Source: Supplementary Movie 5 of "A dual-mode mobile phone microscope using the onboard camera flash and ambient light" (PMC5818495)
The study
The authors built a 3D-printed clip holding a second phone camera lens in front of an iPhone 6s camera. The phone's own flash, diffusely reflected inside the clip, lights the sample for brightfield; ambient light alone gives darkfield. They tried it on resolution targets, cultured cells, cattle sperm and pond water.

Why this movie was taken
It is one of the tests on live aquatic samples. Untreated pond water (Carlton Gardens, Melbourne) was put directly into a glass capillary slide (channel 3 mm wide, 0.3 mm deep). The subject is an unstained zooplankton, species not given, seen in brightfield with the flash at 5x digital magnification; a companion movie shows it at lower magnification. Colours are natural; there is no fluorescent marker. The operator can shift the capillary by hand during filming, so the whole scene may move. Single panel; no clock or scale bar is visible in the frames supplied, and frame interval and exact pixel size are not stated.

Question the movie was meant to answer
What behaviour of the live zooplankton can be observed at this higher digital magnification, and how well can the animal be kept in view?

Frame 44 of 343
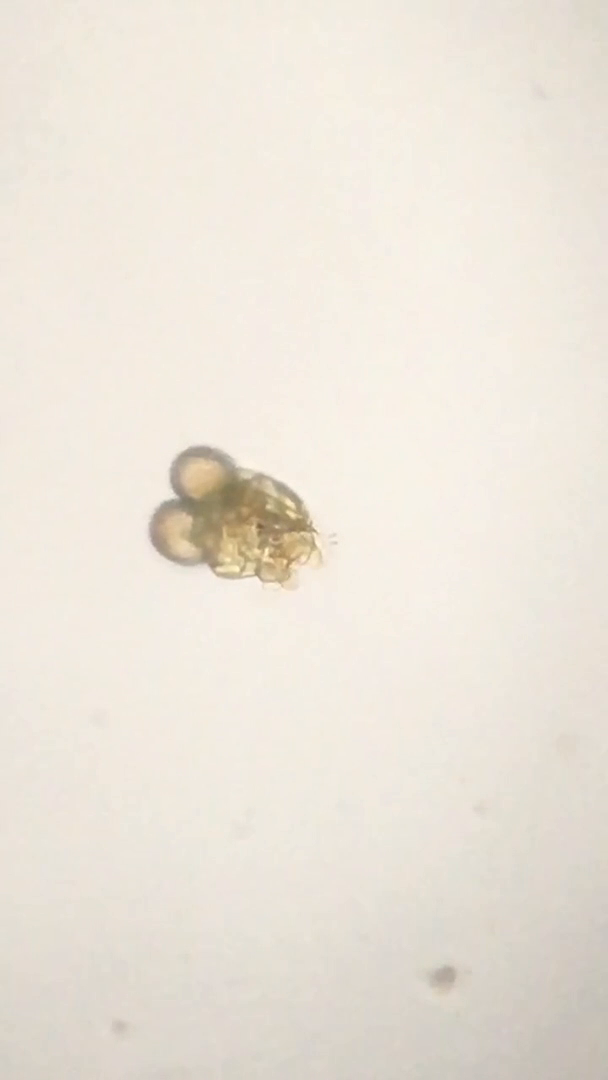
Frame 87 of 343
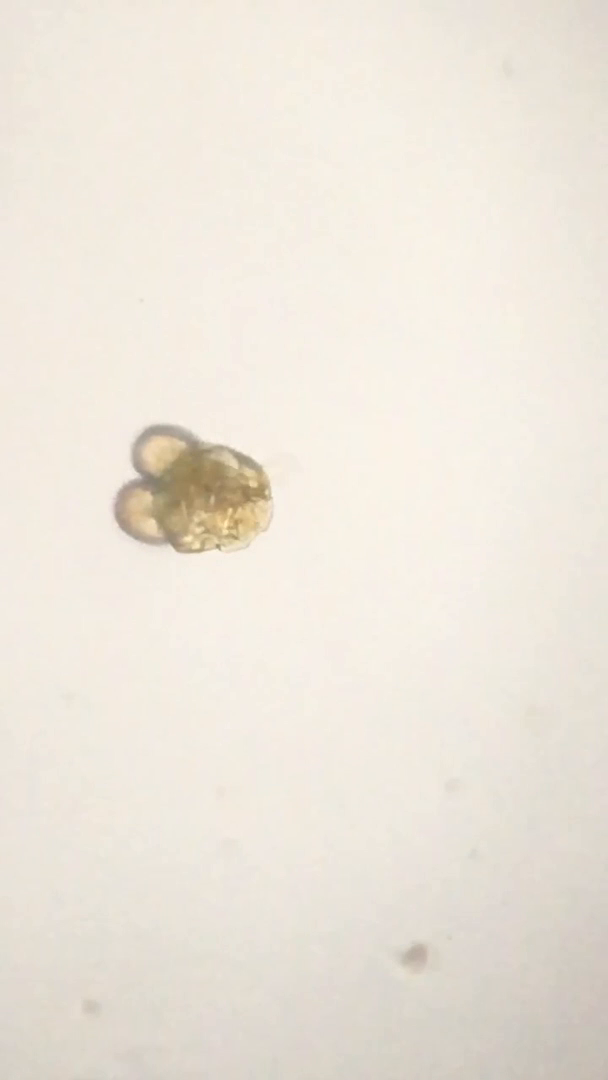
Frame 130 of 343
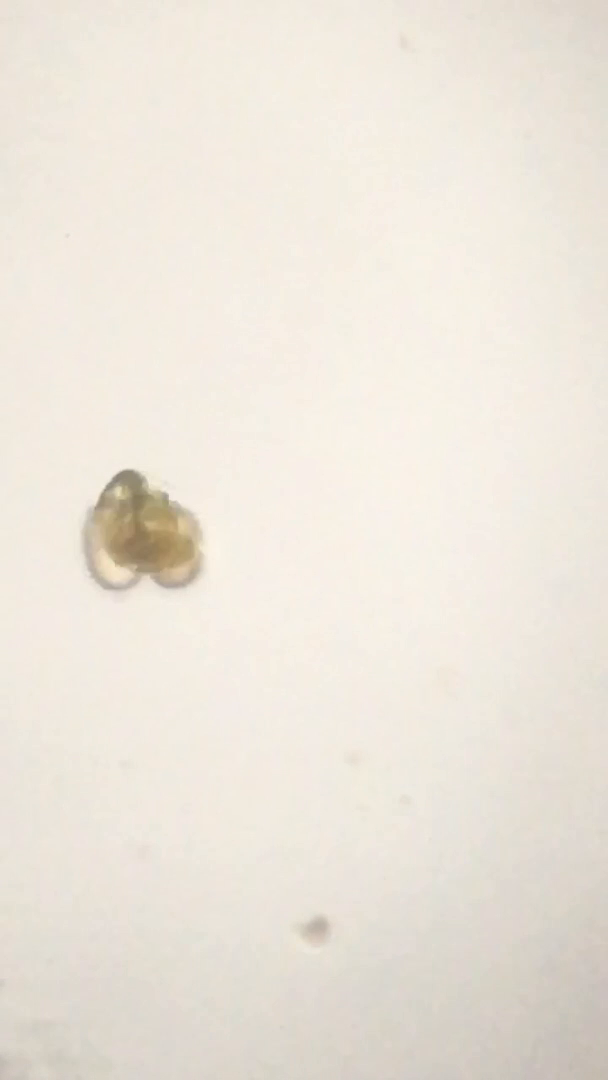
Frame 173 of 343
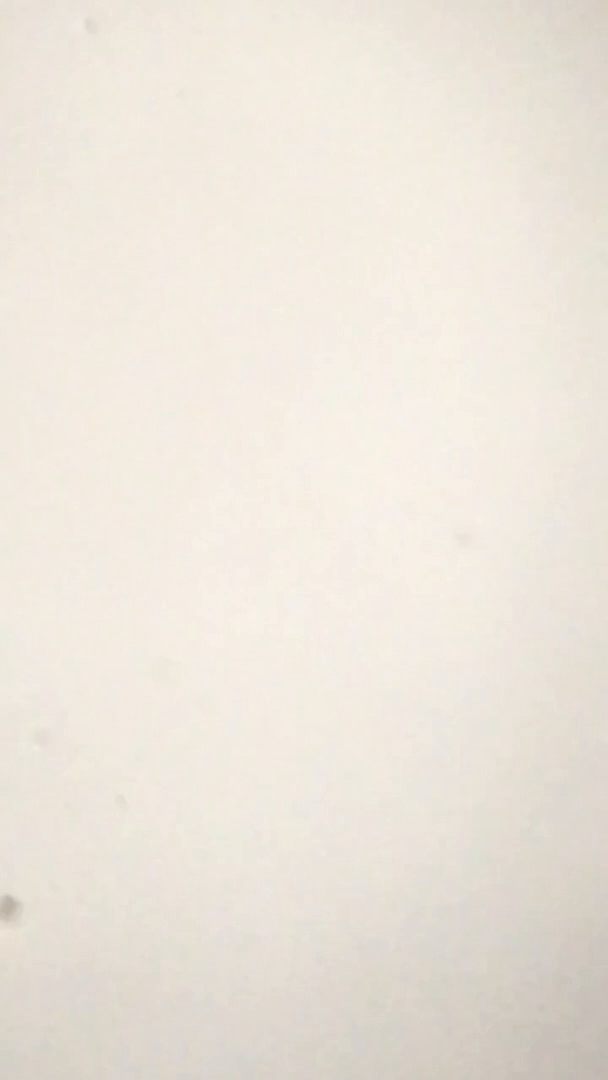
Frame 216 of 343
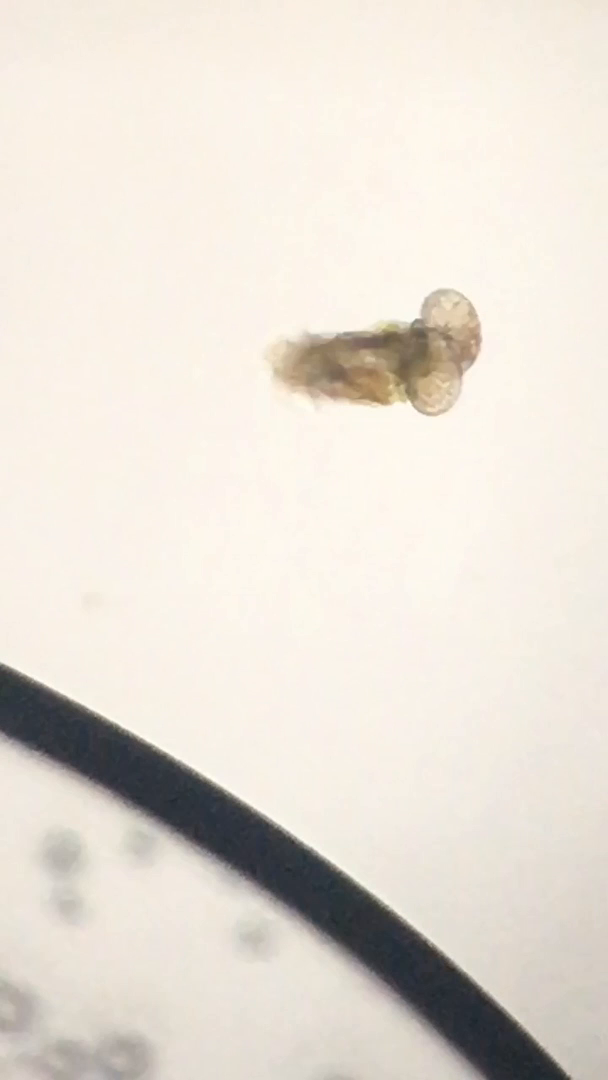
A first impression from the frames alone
The rear may stay pinned while the head swings round: a possible temporary foot anchor. Frames: on the contact sheets the egg-trunk junction lies at nearly the same offset from the large debris speck at 128, 137, 147 and 157, although the head points in different directions; by 167 the whole animal has left that spot. This suggests pivoting about the rear and questions my earlier reading of free loops, in which the rear seemed to swing more than the middle. By eye, the pivot lies close to where the transparent process reached beyond the closed head at 88. Established knowledge: many brachionids attach temporarily with adhesive from foot glands. Inference: the foot may have taken a new hold during the sweep, held the swimming animal for some 30-40 frames and then let go. Sampling every ten frames could mislead if the loops have a similar period.

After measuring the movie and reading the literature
Egg-carrying rotifer swings around a fixed rear point
In one episode from one pond rotifer carrying two eggs, the body swings about while a faint mark behind it, joined to the body by a streak in three frames, stays at one place, as if the animal were held by its foot tip before swimming off.

This is one episode from one animal, a loricate, brachionid-like rotifer with two eggs. The tests that would settle attachment, a side view of the foot and its tip while the body covers it, cannot be run on this film. Two measurements go against the reader's wording: the egg-trunk junction is not pinned, and the stillest point along the projected body lies forward of it.

Until frame 120 the animal sits end-on and nearly still relative to debris. With the head withdrawn, a transparent process, most simply the foot, sweeps out to several sides in frames 87-93. Vigorous turning begins at 121; by 167 the animal has left.

In 34 hand-read frames of 124-161 the junction ranges over 90 x 127 px, with spread 42 px against 48 for the trunk middle and 83 for the head. In 136-146 the trunk middle is the steadier of the two. Equal offsets at 128, 137, 147 and 157 came partly from sparse sampling.

There is, however, a fixed point just behind the animal. A faint dark spot could be measured in 10 of the 11 frames 136-146; in 9 of 10 it is 3.5-5.8 grey levels dark, against control patches varying by 0.5-0.8, and in frame 139 it nearly vanishes. It is absent in all 7 measurable frames outside, 119-120 and 165-169. In the 9 strong frames it keeps its place to a few px. In 3 of the 10 a thin streak joins it to the body. Between 121 and 161 the junction travels about 1,100 px but stays within 85 px of the spot, then leaves almost straight.

The simplest reading is a hold at the tip of a flexible foot, whose base can wander; I put this at about 80 percent for 136-146 and lower, about 65 percent, for most of 121-161, where the body hides the site in 31 of 41 frames. Seen are the spot, the streak and the confinement. Untested are the streak's identity, the adhesive, and whether the hold is on glass or on a particle. Free looping or a particle brought and removed by the animal remain possible.

Foot tip and later spot agree in frame 92 only, while the foot points elsewhere in neighbouring frames, so probing for a site is weakly supported. What held the animal before 120 is open.

The paper text, Fig. 6 and the supplement do not mention this. None of the four other movies opened can test it. The nearest opened paper, PMC8376037, has no passage on the foot. Temporary foot attachment is textbook rotifer biology, so this is probably real but ordinary.

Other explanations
1. Untethered looping in place: about 0.1. For: equal junction and midpoint spread, pivot scan forward of the junction. Against: spot and streak, 85 px bound over about 1,100 px path.
2. A loose particle, snagged or carried in and then removed by the animal: about 0.07. For: the spot is blurred, like other specks. Against: streak reaching the body in 3 frames. A permanent speck is ruled out by the blank site in 119-120 and 165-169.
3. Compression residue: about 0.03. Against: it keeps its place in the debris frame, returns after being covered in 143, and carries a streak whose direction changes.
4. Body or eggs stuck to the glass in 121-161: very low; both move tens of px per frame. It remains possible for the earlier rest, when the foot sweeps freely while the body stays within a few px of its place.

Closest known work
Nearest opened paper: PMC8376037 (keyword reading), linear aggregation of the rotifer Brachionus calyciflorus. Same: behaviour of a brachionid filmed live. Differs: no passage on foot, toe, attachment or adhesion.
PMC10121490 (opened by keyword): Brachionus koreanus swimming; no match for foot, attached, sessile or adhere.
Abstract only: PMC6410801, flatworm attaching and releasing within a minute, different phylum and organ; PMC4354980, transient attachment altering sperm swimming.
Nine searches found no paper on a rotifer pivoting on its foot. Temporary attachment by foot glands is established textbook knowledge, not sourced here. What is left as new: only this single filmed example, not a new kind of behaviour.

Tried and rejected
Automatic green-patch tracking of the junction failed on overlay, so junction and head are hand-read without an overlay check. First Movie 4 tracking locked onto an oversized region and was redone. The pivot scan came out against a rear pivot in projection. The second-speck reference was not used through the episode. The spot could not be measured in 121-135 or 147-164; a check gives hints at 134, 135 and 148, but there the body overlaps the site and they are not counted.

